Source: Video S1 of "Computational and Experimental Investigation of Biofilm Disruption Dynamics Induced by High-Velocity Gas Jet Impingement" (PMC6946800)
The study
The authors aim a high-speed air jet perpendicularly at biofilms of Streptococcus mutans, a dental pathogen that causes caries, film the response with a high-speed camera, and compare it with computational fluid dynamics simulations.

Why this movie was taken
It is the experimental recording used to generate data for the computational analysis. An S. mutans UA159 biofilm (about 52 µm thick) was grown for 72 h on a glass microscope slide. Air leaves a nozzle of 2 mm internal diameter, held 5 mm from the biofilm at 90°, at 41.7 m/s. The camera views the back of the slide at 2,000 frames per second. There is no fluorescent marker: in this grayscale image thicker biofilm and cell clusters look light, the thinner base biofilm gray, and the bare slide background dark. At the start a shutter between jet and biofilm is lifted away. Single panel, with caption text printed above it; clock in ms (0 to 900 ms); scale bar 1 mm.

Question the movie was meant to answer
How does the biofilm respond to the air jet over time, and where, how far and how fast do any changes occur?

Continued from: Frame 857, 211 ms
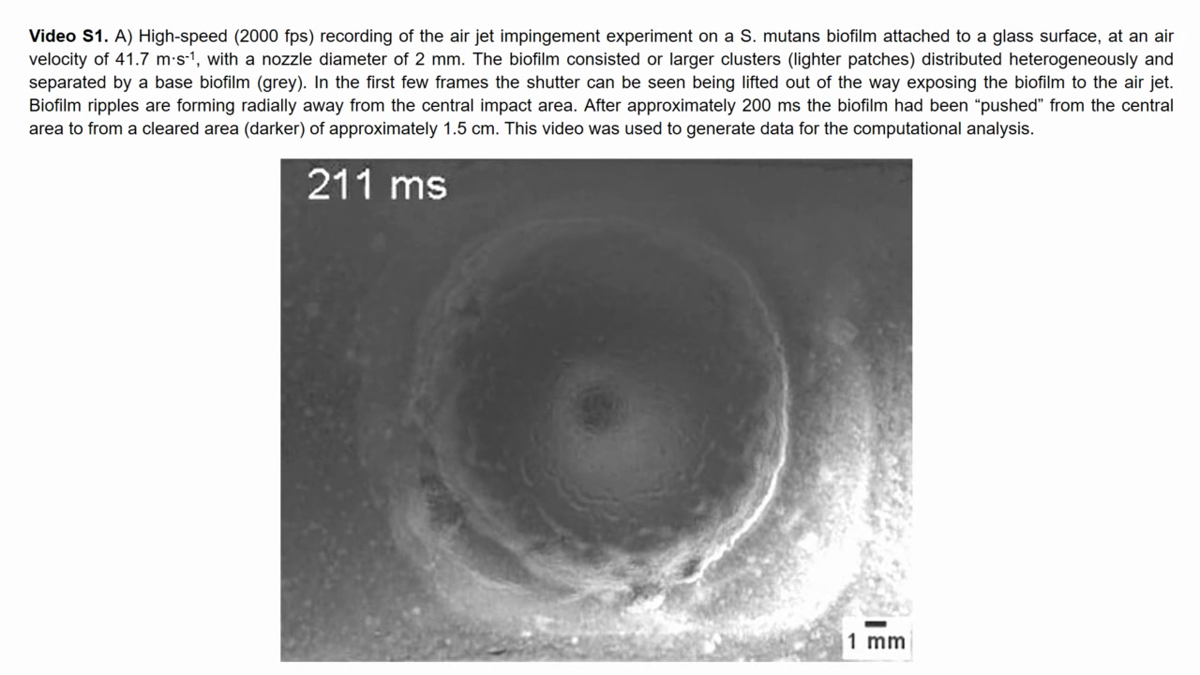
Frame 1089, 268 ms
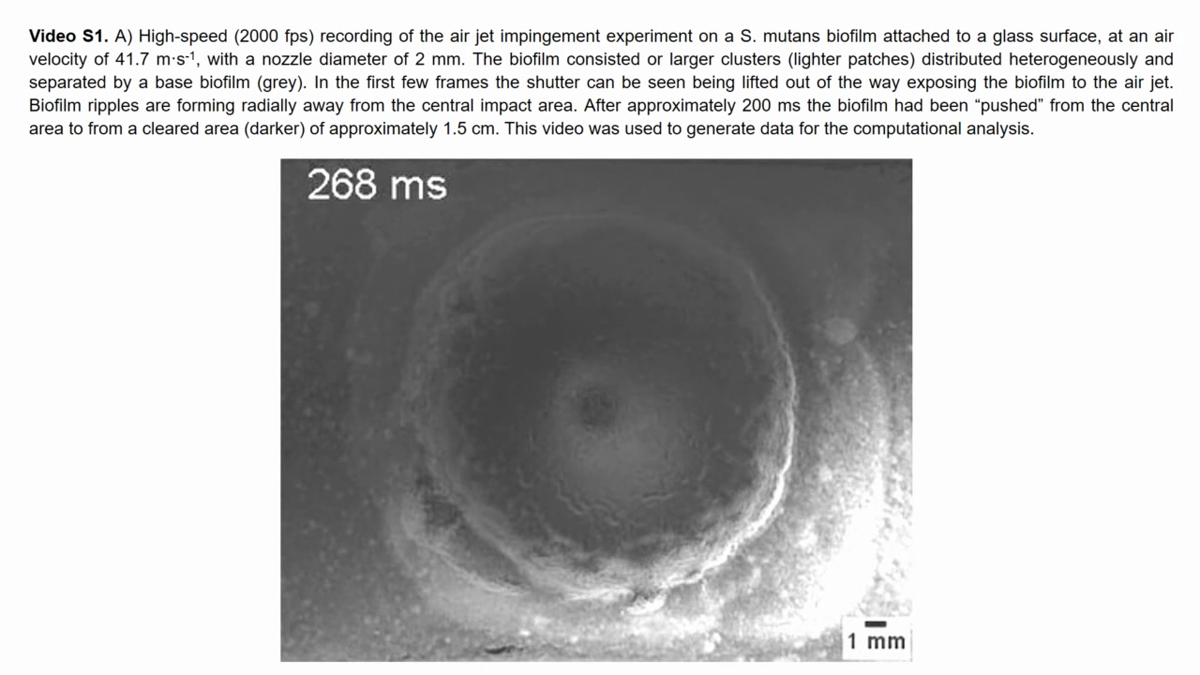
The biofilm rim continues to creep while its piled matrix compacts. The ridge facing the 12 mm cluster advances only about 0.3 mm in 57 ms, to roughly 9.5 mm from the impact point, slower than before. The dark pit on its lower flank flattens and closes by the end, and ragged remnants along its inner face become more continuous with the rim. Cohesive matrix is probably still being dragged outward and pressed into the pile. The gap on the opposite side persists, so this settling is uneven.

The edge of the pale band moves about 0.5–1 mm farther, past the 12 mm cluster, which regains its contrast by about 250 ms without having shifted. The band therefore travels as a bulge of liquid or soft matrix over anchored biofilm, rather than pushing the whole film.

About 13 mm out, on the side between the patch and the dense lump, a thin dark break opens along a pale straight margin. It may be film tearing or drawing back there, although the margin could be an edge of the slide or holder.

Inside, strands facing the 12 mm cluster drift outward by about 0.4–0.5 mm, faster than the rim, so the thinned floor is still feeding it. The core becomes less dark relative to its surround, for an unknown reason.

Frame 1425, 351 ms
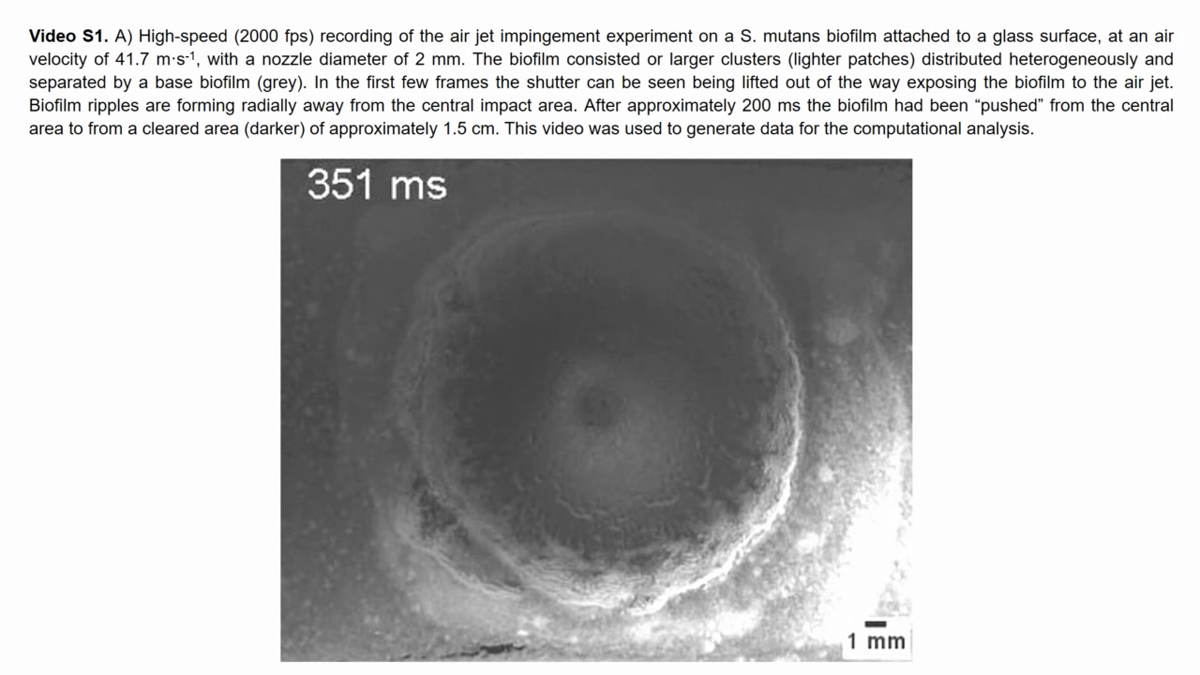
The biofilm rim is still yielding, but very slowly, and it is taking in material at its front. Over 83 ms the ridge facing the 12 mm cluster advances only about 0.3 mm, to nearly 10 mm from the impact point. On its lower flank the ridge overtakes and absorbs the lump just ahead of it. That lump is the dense cluster first seen nearly 8 mm out, so the film has carried it more than 2 mm before swallowing it. Weakened shear plus matrix cohesion would give this slow, creep-like motion, although continued supply of matrix from inside may help.

The 12 mm cluster remains distinct and fixed, and small clusters near it hold, so the biofilm there is anchored. The pale band, which has already passed it, spreads another 0.5–1 mm toward the limit of view, as a thin liquid or soft surface layer would.

The dark break about 13 mm out lengthens to roughly 0.2 mm² in area.

Inside, scalloped wrinkles about 5 mm out remain nearly fixed, suggesting well-attached residue, whereas strands facing the 12 mm cluster still drift 0.3–0.6 mm outward. Short radial grooves now show along the rim's inner face. The 2 mm core stands out less because the core itself has paled; its surround has hardly changed.

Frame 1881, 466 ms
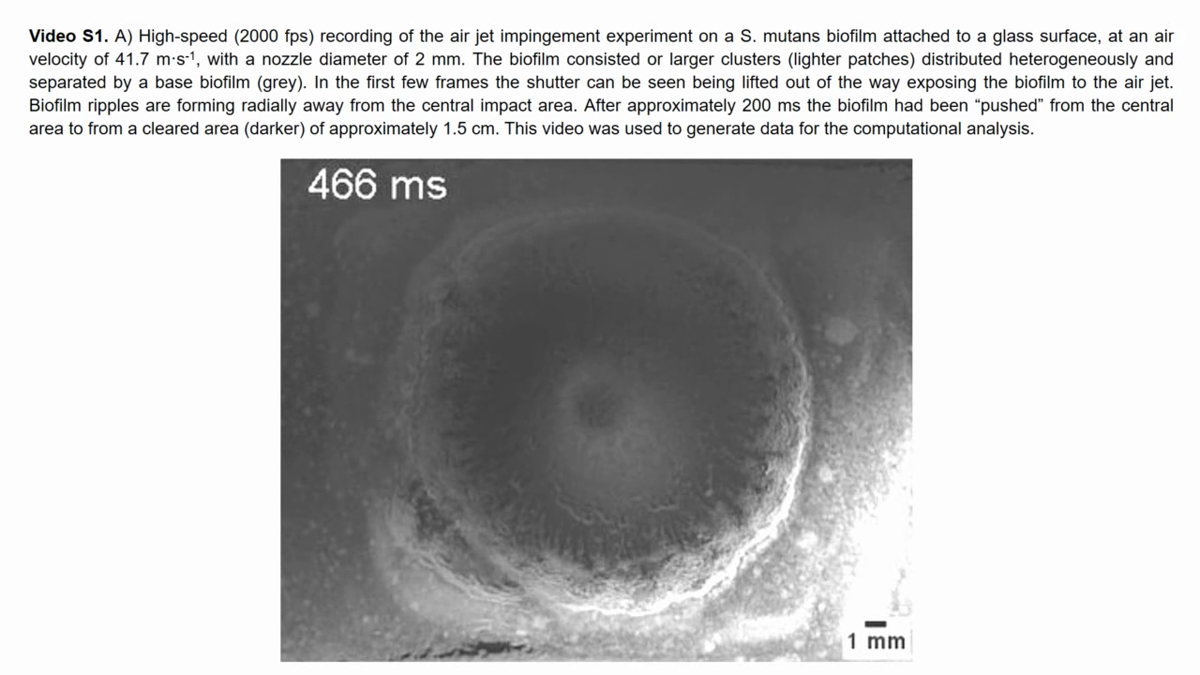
The biofilm rim is still creeping while its inner face erodes into radial streaks. Over 115 ms the ridge facing the 12 mm cluster advances only about 0.3 mm, to about 10 mm from the impact point, slower again than before. Along the rim's trailing side, short dark grooves and pale strands that were faint at 351 ms lengthen and multiply, pointing outward along the airflow. Shear is probably stripping the weaker matrix and stretching tougher strands between better-attached spots. Uneven drainage of a thin liquid film could give a similar pattern.

Ahead of the ridge, the 12 mm cluster and the granules near it stay in place, so adhesion there still exceeds the load. On another side the dark break about 13 mm out more than doubles, to about 0.5 mm², so the outer film is still being deformed somewhere.

The scalloped wrinkles about 5 mm out barely move. In contrast, on the flank facing the 12 mm cluster one strand moves from about 6.3 to 7.1 mm and another has joined the rim, both outpacing the ridge. Thin residue can therefore be held in one sector while it still flows in the next. The core stays as pale as at 351 ms but looks more mottled.

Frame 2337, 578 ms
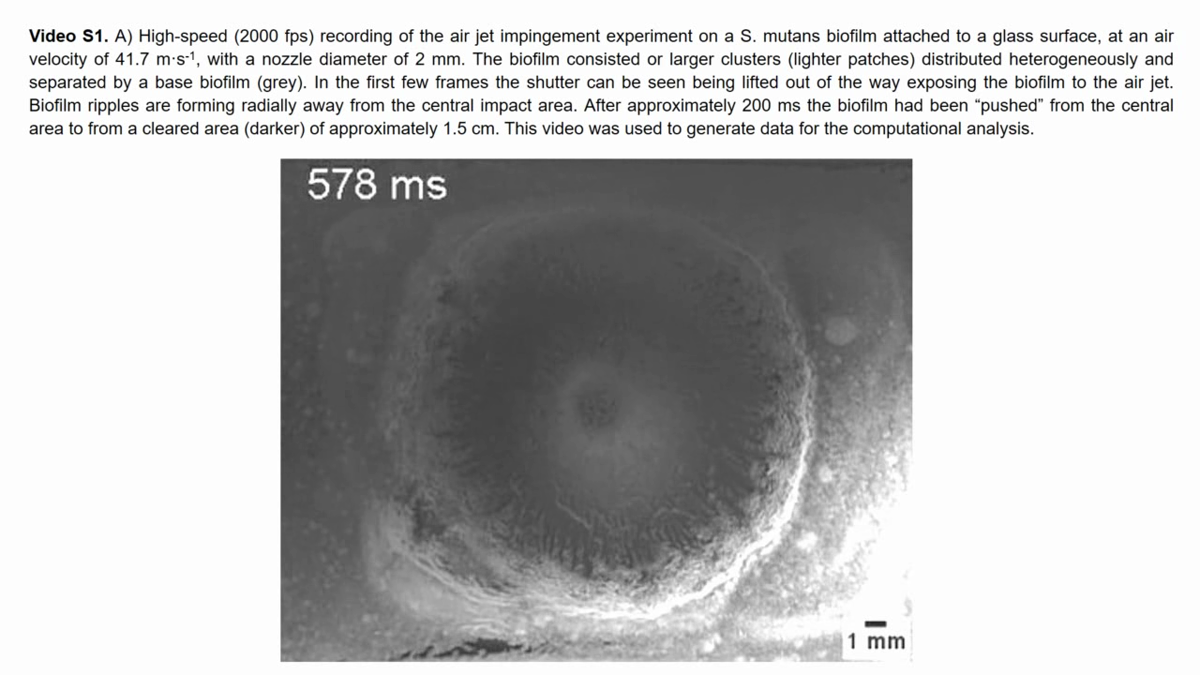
The biofilm is now being reworked mainly behind its rim, while the front barely advances. Over 112 ms the ridge facing the 12 mm cluster moves only about 0.2 mm, to about 10.2 mm from the impact point. Behind it, the radial grooves lengthen, darken and spread around more of the inner face, leaving pale strands between them. Air shear is probably draining weak matrix along these channels, while better-attached or more cohesive strands resist; retreat of a thin liquid film could still contribute.

The scalloped wrinkle inside the rim breaks up gradually: one half straightens into a short strand by about 550 ms, and the other bends into an arc that fades among the grooves. That residue was therefore not permanently anchored, and slow stretching or local detachment could explain its loss.

The thinned floor keeps moving outward in other sectors: the strand facing the 12 mm cluster advances about 0.5 mm, to 7.5 mm, several times the ridge's own travel. Material is therefore still closing on the rim from behind. Fine radial streaks also begin to appear around the 2 mm core.

The 12 mm cluster holds its position, but the dark break about 13 mm out grows to about 0.75 mm², so part of the outer film still yields.

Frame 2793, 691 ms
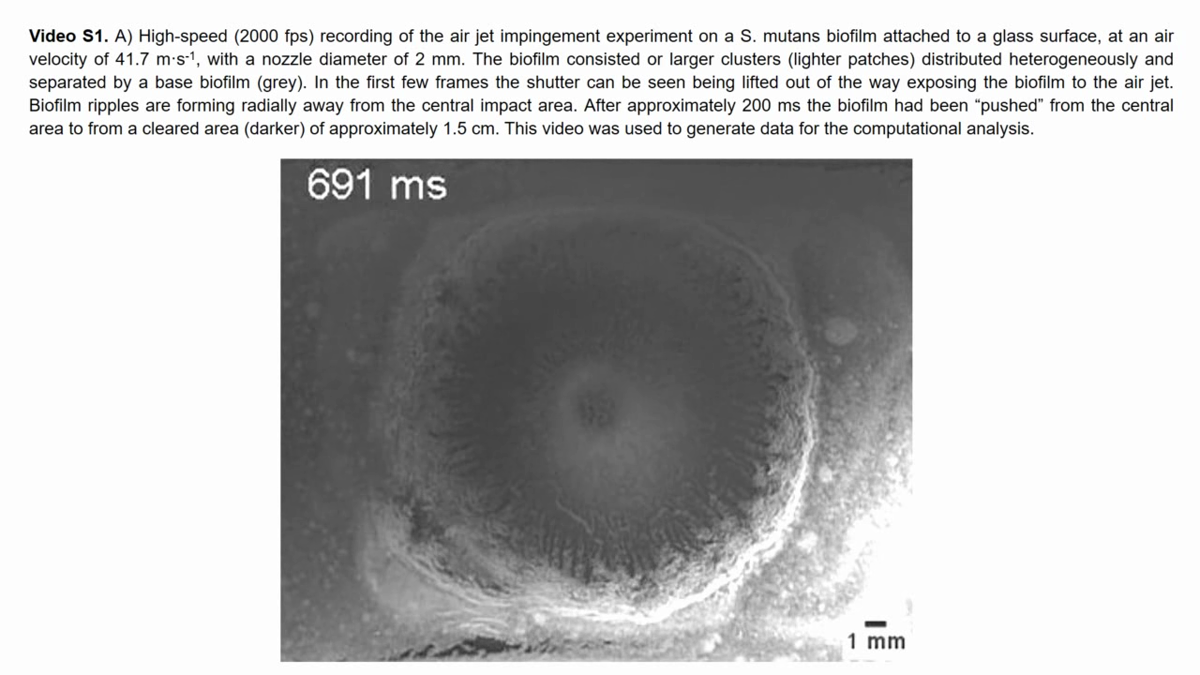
The biofilm rim is close to stopping: over 113 ms the ridge facing the 12 mm cluster creeps only about 0.15 mm, to about 10.4 mm from the impact point, and the cluster itself does not move. Air shear there now barely exceeds matrix cohesion and adhesion to the slide.

Behind the rim, the film is still mobile. On the same flank an inner strand moves about 0.5 mm outward, from 7.5 to 8.1 mm, and a similar one advances about as far on the neighbouring flank. Residual matrix on the thinned floor is therefore still sheared toward the pile, probably because a thin layer nearer the jet feels more stress than the thick, piled rim.

The radial grooves lengthen slightly and become darker and better separated, while the pale strands between them thin but stay in place. This sharpening suggests air is still drawing weak matrix or liquid from the channels. Fine radial streaks also strengthen around the 2 mm core, so the paler layer there is being scored too, by erosion or by drying. The straightened wrinkle persists.

The dark break about 13 mm out widens to nearly 1 mm², so deformation continues outside the rim as well.

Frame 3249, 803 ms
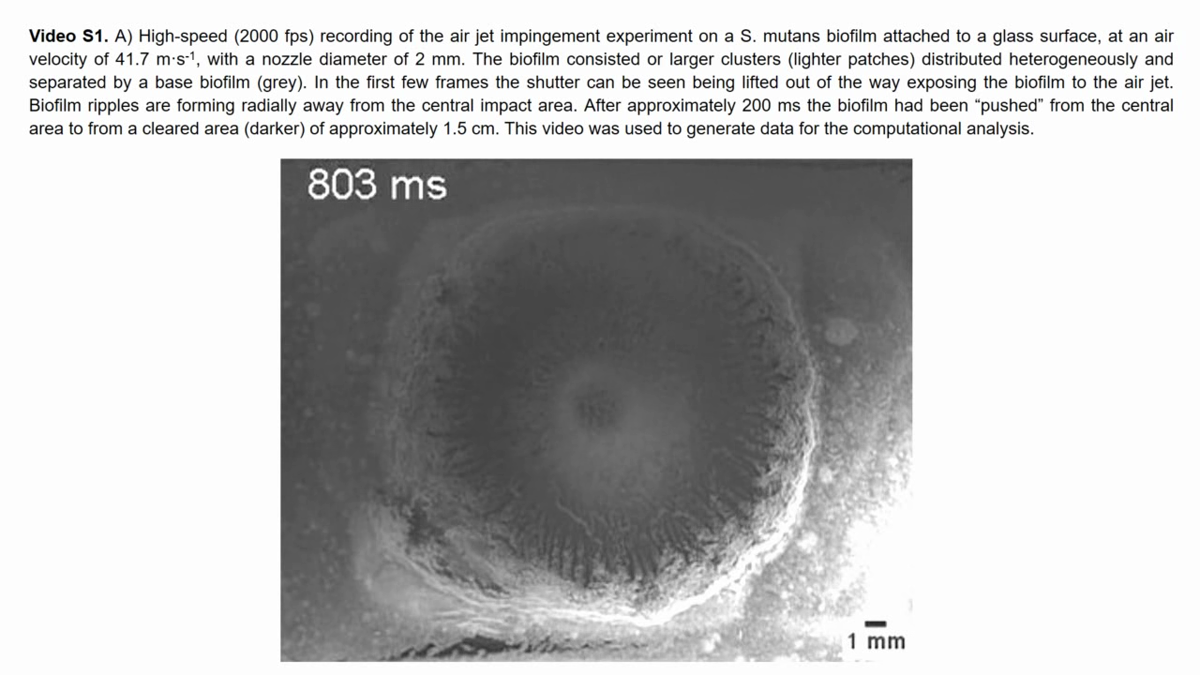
The biofilm rim has almost stopped, although the jet presumably still blows. The ridge facing the 12 mm cluster moves about 0.1 mm in 112 ms, just above what can be resolved, and lies about 10.5 mm from the impact point. The 12 mm cluster remains in place. After millimetres of movement in the first tens of milliseconds, this near-standstill fits a yield-stress material: matrix cohesion and adhesion to the slide nearly hold against the weaker shear at that distance. Thickening of the pile would slow it too.

The interior has not stopped. Strands in the thinned floor still drift about 0.4–0.6 mm outward, and on one flank reach the back of the rim. The grooves along the trailing side, by contrast, are now nearly constant in depth and spacing, so that channel pattern has matured.

Small dark pits appear in the paler layer beside the 2 mm core, on the side toward the straightened wrinkle, and the break about 13 mm out reaches about 1 mm². Local erosion, retreat of liquid or drying could each explain these.

The rim shows no recoil, but under sustained load that cannot separate permanent flow from stored elastic strain; only removing the jet could.

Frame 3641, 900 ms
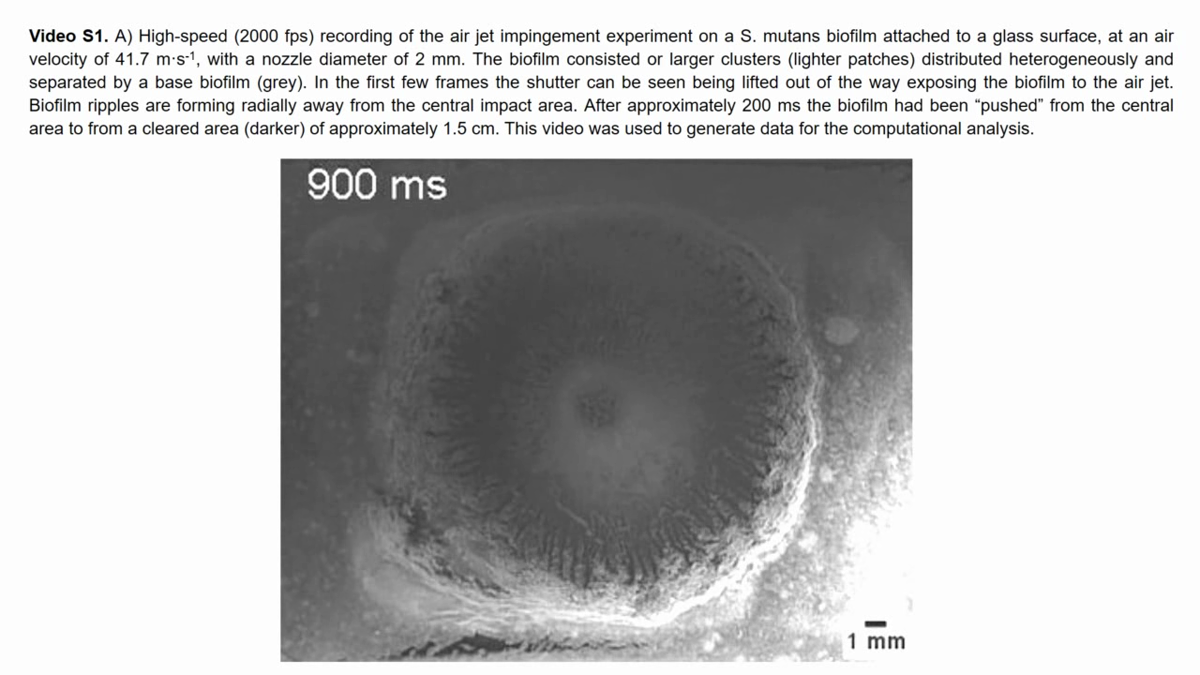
The biofilm rim is close to arrest but still creeps. Over the last 97 ms, the ridge facing the 12 mm cluster advances a little under 0.1 mm, to about 10.6 mm from the impact point, while the cluster shows no movement. Matrix cohesion and adhesion to the slide nearly balance the weakened shear there, as expected of a material near its yield stress.

The last drifting strand on that flank moves about 0.2 mm, so supply from the thinned floor is also running down. The grooves behind the rim no longer change measurably and the short inner wrinkle is a little fainter toward one end. The paler layer beside the core looks more pitted, and the dark break about 13 mm out still grows, to about 1.2 mm², so not every part of the film has settled.

The outcome is a piled rim about 20 mm across; its grooved inner face leaves a smoother thinned floor about 15 mm across, with most movement done in the first 200 ms. The authors call this area cleared, but the mottled 2 mm core and its paler surround persist, so a thin residue may remain; grayscale alone cannot exclude moisture, lighting or the nozzle seen through the glass. The displaced rim's permanence stays untested while the load presumably continues.

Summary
*Streptococcus mutans* cocci live in a secreted, hydrated matrix that holds them to each other and to the slide. Intact *S. mutans* biofilm measured elsewhere is a soft solid at small strain (storage modulus about 32 kPa, loss modulus about 4 kPa; PMC4327733). Within seconds the cells cannot remodel it, so its response here is mechanical. By 3 ms the matrix around the impact point lost its granular texture, and by 10 ms it flowed in concentric ripples. New crests kept forming inside older ones (32 ms), which favours sustained shear instability over a single buckling event. By 65–130 ms the interior thinned while crests fused into a rim about 8 mm out. A 2 mm patch and a dense cluster were rafted outward, the cluster by more than 2 mm before the rim absorbed it. The rim crept to about 9 mm at 211 ms, 10 mm at 466 ms and 10.6 mm at 900 ms, slowing roughly exponentially toward a limit. The simplest explanation is a viscoelastic film with a yield stress: it flows where shear exceeds matrix strength, and nearly stops where cohesion and adhesion balance the weaker outer shear. A thickening pile would also slow it. Behind the rim, thin residue kept drifting outward until late.

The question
The biofilm rippled, flowed outward and piled into a rim about 20 mm across, around a thinned floor about 15 mm across. Disturbance spread about 4 mm by 1 ms, 5 mm by 3 ms and 6–7 mm by 10 ms, but about 10 mm on one flank. Strong crests then moved at roughly 20–60 mm/s (32–65 ms, depending on direction). On the flank facing the 12 mm cluster, the ridge slowed to roughly 8 mm/s by 166–211 ms, 4 mm/s by 268–351 ms and 0.7 mm/s by 803–900 ms, so it was close to arrest but not arrested. The movie answers where, how far and how fast clearly for the rim, but only partly for material response: grayscale does not prove bare glass, and no unloading is shown to separate flow from stored strain.

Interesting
Biofilm residue seems to persist around the 2 mm core, becoming streaked and pitted after about 580 ms. The study's companion simulation (to 20 ms) also leaves a very thin central layer. Low shear does not explain the paler ring well, since it lies 1–3 mm out, where jets generally shear strongly. A strongly attached basal layer could leave cells able to regrow. Confidence is low to moderate, since lighting or the 2 mm nozzle seen through the glass may contribute. Live/dead and glucan staining with confocal imaging after the jet, then regrowth, would test it.

Radial grooves and pale strands form behind the rim from about 350 ms and mature by about 700 ms. The strands may be tougher glucan or DNA stretched between anchors. The pattern is clear, its cause uncertain; a draining liquid film could mimic it. Labelled matrix, or mutanase, dextranase or DNase pretreatment, would distinguish these.

A pale band ran ahead of the rim and passed over the 12 mm cluster, which blurred near 190 ms and re-emerged by about 250 ms without moving. This suggests a bulge of liquid or soft matrix travelling over anchored biofilm (moderate to high confidence). A dark, ragged break also opens about 13 mm out from about 210 ms and is still growing at 900 ms (about 1.2 mm²); tearing is possible, but it follows a straight margin that may be an edge of the slide or holder (low confidence on cause). Side-view imaging, tracer beads and dyed liquid would test both.

